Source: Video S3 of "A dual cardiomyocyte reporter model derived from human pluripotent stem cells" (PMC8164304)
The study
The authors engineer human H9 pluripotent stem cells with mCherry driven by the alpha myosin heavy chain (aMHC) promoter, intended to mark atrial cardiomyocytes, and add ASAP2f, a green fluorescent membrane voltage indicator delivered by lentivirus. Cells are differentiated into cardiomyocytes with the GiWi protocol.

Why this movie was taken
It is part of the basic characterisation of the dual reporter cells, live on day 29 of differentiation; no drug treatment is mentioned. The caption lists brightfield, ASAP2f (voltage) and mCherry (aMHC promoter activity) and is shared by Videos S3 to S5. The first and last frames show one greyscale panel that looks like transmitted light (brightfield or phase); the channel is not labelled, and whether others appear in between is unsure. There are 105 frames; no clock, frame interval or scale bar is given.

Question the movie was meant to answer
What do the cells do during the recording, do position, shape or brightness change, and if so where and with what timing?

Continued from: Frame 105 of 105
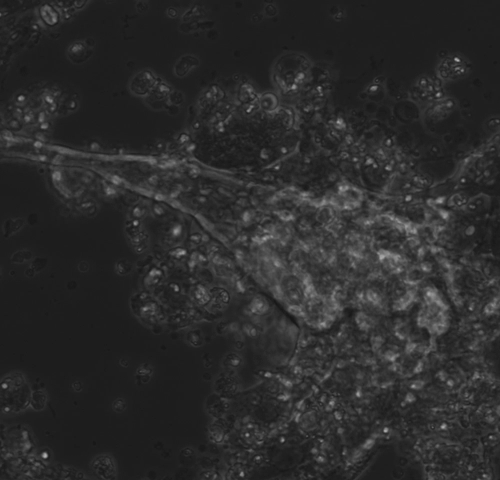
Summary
In cardiomyocytes generally, an action potential triggers calcium release, myosin shortens the sarcomeres, and SERCA and sodium-calcium exchange clear the calcium so the tissue can relax. Here a thick mass of day-29 cells, joined to a cable by two strands, is quiet at the start and contracts twice. The first contraction begins between frames 30 and 31, peaks near 33 to 34, relaxes mostly by 43 and creeps outward until about 49. After a long rest, the second begins between frames 86 and 87, peaks near 89 to 90, relaxes mostly by 99 and nearly settles by 102. The two onsets are 56 frames apart. Each contraction draws the cable toward the mass by about 8% of the field's width, the outer wedge slightly less and the lower corner about a tenth as far, while most detached cells stay put. Re-lengthening begins beside the mass and spreads outward to the cable. Stretched matrix and neighbouring tissue probably drive the recoil, which carries the inner wedge slightly past rest before it settles. The resting shape at frames 1, 56 and 105 is nearly the same, so the deformation is largely reversible.

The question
The cells contract and relax twice in a matching sequence. Position and shape change most in the outer wedge, cable and attached clumps, and little at the lower corner; the strands bend and the wedge shortens. Between beats the only movement is a sideways drift of the cable by under 2 pixels from about frame 79, without any pull toward the mass. Brightness shows only local changes, as when one strand cell loses its bright edge, which fits movement in depth. Timing is clear in frames, but the real beat rate is unknown without a frame interval, and two beats in this video cannot prove regularity. The view appears to be transmitted light, so it does not test voltage or aMHC promoter activity. The companion videos show the same field in those channels. In Video S4, ASAP2f in the mass dims by roughly 8 to 10% with each of three contractions, about 51 frames apart, while a bright detached cell stays steady. In other stem-cell-derived cardiomyocytes ASAP2f dims on depolarisation [PMC9332902], so each contraction probably follows an action potential, although movement and focus may add to the dimming. In Video S5, mCherry is faint and strongest in the mass, which moves twice, also about 51 frames apart. Together these support slow, fairly regular beating, if the three videos share a frame rate.

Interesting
First, contraction peaks in the inner wedge, then the outer wedge, then the cable's far end, and relaxes in the same order in both beats; the centre and far side of the mass shift last, toward the upper strand, by about a tenth of the cable's travel (largest near frames 38 to 40). I am confident of the order, but not whether it reflects delayed excitation or viscoelastic coupling. ASAP2f labels the cable as well as the mass, so faster, motion-corrected imaging with and without a myosin inhibitor would separate electrical delay from mechanical lag.

Second, movement is largest far from the thick mass, yet along the lower strand it falls off most steeply just inside the bend. The cells that move most may therefore be towed by force made farther in. I am moderately confident; mapping local strain alongside calcium, then cutting a strand with a laser, would locate active shortening.

Third, tissue beyond the cable, including a cell in a separate patch, shifts inward near peak (frame 34) by about a tenth of the cable's travel and is back at rest by frame 56. Matrix or cell processes may link the patches mechanically, or the patch may beat itself. I am confident of the shift but not its cause; severing the cable while recording voltage in both patches would test this.

